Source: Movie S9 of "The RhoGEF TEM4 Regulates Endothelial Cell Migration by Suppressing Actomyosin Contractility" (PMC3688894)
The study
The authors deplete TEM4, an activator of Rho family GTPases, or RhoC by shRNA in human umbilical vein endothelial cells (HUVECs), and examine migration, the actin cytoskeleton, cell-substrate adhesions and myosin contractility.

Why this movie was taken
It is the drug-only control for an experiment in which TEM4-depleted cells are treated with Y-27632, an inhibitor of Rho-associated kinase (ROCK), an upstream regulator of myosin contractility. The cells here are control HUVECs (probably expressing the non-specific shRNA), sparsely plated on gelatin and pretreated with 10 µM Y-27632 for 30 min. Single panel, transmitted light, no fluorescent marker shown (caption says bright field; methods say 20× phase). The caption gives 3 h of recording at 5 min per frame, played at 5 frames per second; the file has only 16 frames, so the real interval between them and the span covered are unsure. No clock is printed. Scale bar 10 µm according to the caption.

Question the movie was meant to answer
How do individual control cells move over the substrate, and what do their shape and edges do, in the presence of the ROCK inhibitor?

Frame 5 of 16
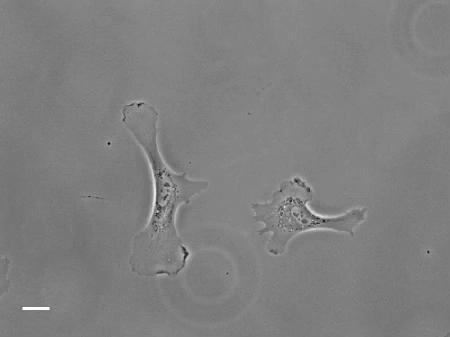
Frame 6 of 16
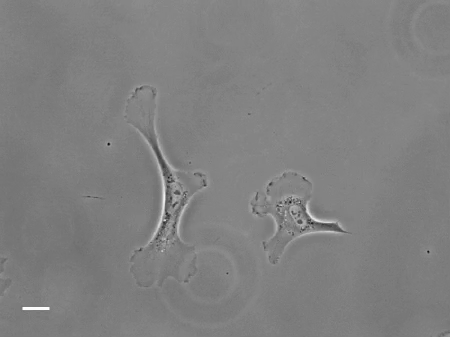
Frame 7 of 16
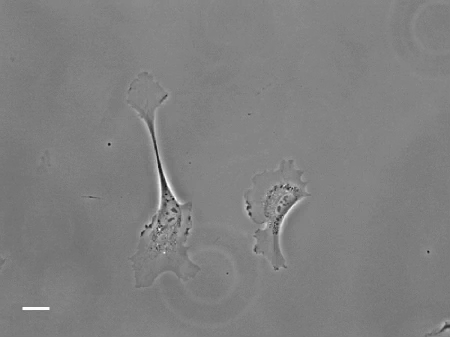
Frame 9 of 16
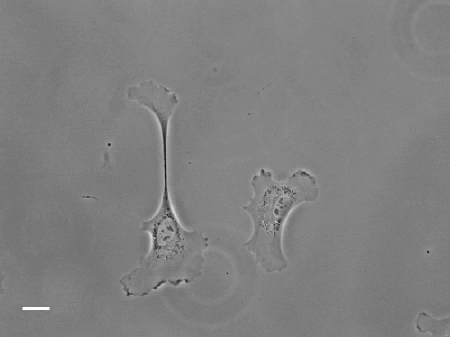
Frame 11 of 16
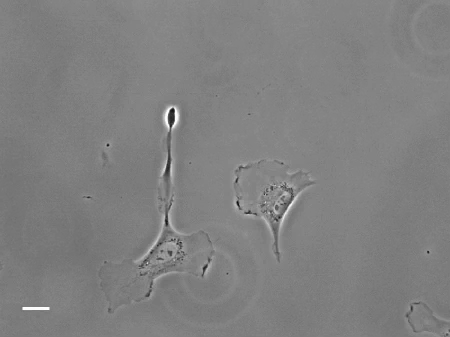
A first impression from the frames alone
A severed tail fragment keeps shortening by itself until it is a dot. Seen: the strand left behind after the tail broke is almost one scale bar long in frame 5. It shortens over successive frames and is a compact speck by about frame 12, where it stays. The end that had faced the cell appears to move most, so it gathers toward the old tail tip. The notes call it stationary and do not follow it. Known: tail remnants and retraction fibres can keep membrane and actin after separation, and thin membrane tubes can round up under surface tension. Inference: this nucleus-free piece may be contracting or disassembling slowly with ROCK inhibited. Its slow pace contrasts with the sudden recoil of the attached tail. Residual actomyosin, passive membrane tension, or loss of anchors along its length could each explain it. It is small and of low contrast, so the lengths are approximate.

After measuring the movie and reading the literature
One left-behind cell tail shrinks to a dot
In one crawling blood-vessel cell treated with a ROCK inhibitor, a thread of tail left stuck to the dish drew in over about seven frames to a compact dot at a thickening it already had; what pulled it in was not tested.

What cannot be said comes first. The cause was not tested: nothing labels actin, myosin, membrane or adhesions, and no free strand in an untreated control was found to compare with. The observation rests on one strand in one cell, with one partial match in the four other movies opened.

As the left-hand cell pulls away between frames 4 and 5 it leaves a thread of its tail on the gelatin. The thread shortens from about 23 px, nearly the 26 px scale bar, to 18 px in frame 9, 12 in frame 10, 10 in frame 11 and 6 in frame 12. It then remains a dot of 4.5-6 px. A fixed-threshold method gives 19 to 5 px, and a blank band never crosses its threshold. Neither series is perfectly smooth: both dip around frame 7, where the faint far end drops out.

The end that had faced the cell does most of the travelling, about 14 px. The far end comes in by about 5 px around frame 12, though its earlier position depends on threshold. The dot forms at a thickening visible while the tail was attached, not at the original tip about 17 px further out. The outermost tail had already gone from view by frame 5, so some drawing in or thinning began before or at the break. Peak darkness is 74 in frame 5, falls to 52-59, then rises to 88-108, while summed darkness ends about 20% lower. That favours compaction but leaves room for some loss.

In S3, RhoC-depleted without drug, a residual thread on a torn-off piece disappears into its bead, which stays a dot. The bead existed before the break, so this suggests, without proving, that the inhibitor is not needed. S2's shed thread is seen too briefly, and S1 and S8 gave no free strand to follow. The suggested 'slow pace' under the drug is untested.

My inference is a tense remnant drawing in as its attachments release. Active contraction is not excluded: pulled axonal tubes contract despite Y-27632.

The source paper uses S9 only for persistence; Figures 8 and 2 show no shed tails. The nearest paper describes HUVEC tails that break off and crawl before halting, and retractosomes are beads on broken retraction fibres. What is left as new is a small detail: one thread, one dot, at a place already thickened.

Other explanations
1. Active actomyosin or other actin contraction in the nucleus-free piece: about 0.25. For: gradual compaction. Against: ROCK is inhibited, though other kinases can activate myosin (established knowledge) and Y-27632-insensitive, myosin II-independent contraction is reported in axonal membrane tubes (PMC13578904). Untested.
2. Loss of material from the ends (rupture, vesiculation, disassembly): about 0.13 as the main cause. For: summed darkness ends about 20% lower, and the outer tip had gone by frame 5. Against: the dot becomes darker than any part of the strand was (88-108 against at most 74), and most contrast is retained. Phase contrast is not a mass measurement.
3. Strand tilting or peeling and seen end-on, fading, or debris landing: about 0.07. For: a particle in S1 changes from dot to rod, and a mobile speck lies nearby. Against: continuity with the attached tail, gradual asymmetric shortening, dot at the earlier thickening, fixed specks stable.
4. Drug-specific slow shortening: not supported and not testable here. No free strand in an untreated control was found, the S3 case is only partial, and frame intervals are uncertain.

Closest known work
Nearest: PMC4063953 (opened). HUVECs infected with a Bartonella mutant fail to retract the rear, the thin connection breaks and 'the fragment left behind migrated on the substrate for a few hours and then came to a halt'. Same: cell type, anchored tail breaking off and followed afterwards. Differs: large motile fragments in infected cells.
PMC7842913 (opened): BepC drives similar tail fragmentation through RhoA-ROCK; fragmentation is scored with Y-27632. Differs: HeLa cells in the live movie, and no strand length found in the passages read.
PMC11473597 (opened), review: migrasomes at tips and junctions of retraction fibres; retractosomes (50-250 nm) bead along broken-off retraction fibres within minutes. Same: a shed fibre reshaping into round bodies. Differs: many small beads or growing vesicles. The primary retractosome paper, PMC9525614, could not be opened.
PMC13578904 (opened): contraction in attached, pulled axonal tubes despite Y-27632. Differs: not a shed tail.
PMC9950420 (search abstract only): tension-driven swelling on retraction fibres.
Left as new: one thread drawing in to one dot at a pre-existing thickening, a detail rather than a new kind of event.

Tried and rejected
Drift and focus (two fixed specks stable); noise (blank band below threshold); simple fading (late dot darker than the strand); unrelated debris (continuity with tail). The first length script broke the strand at internal gaps and gave 4, 8, 12 and 18 px in frames 5-8, an apparent lengthening; it was replaced by the method of a check. Recovering the S9 frame interval from shape change per frame was inconclusive. An S3 right-cell speck was rejected: it is already under the cell in frame 3. S8 threads were rejected as still attached. Searches on severed tails, shed fragments, tube tension and fibre recoil found no report of the same event; open papers only, so older work on tail retraction is untested.

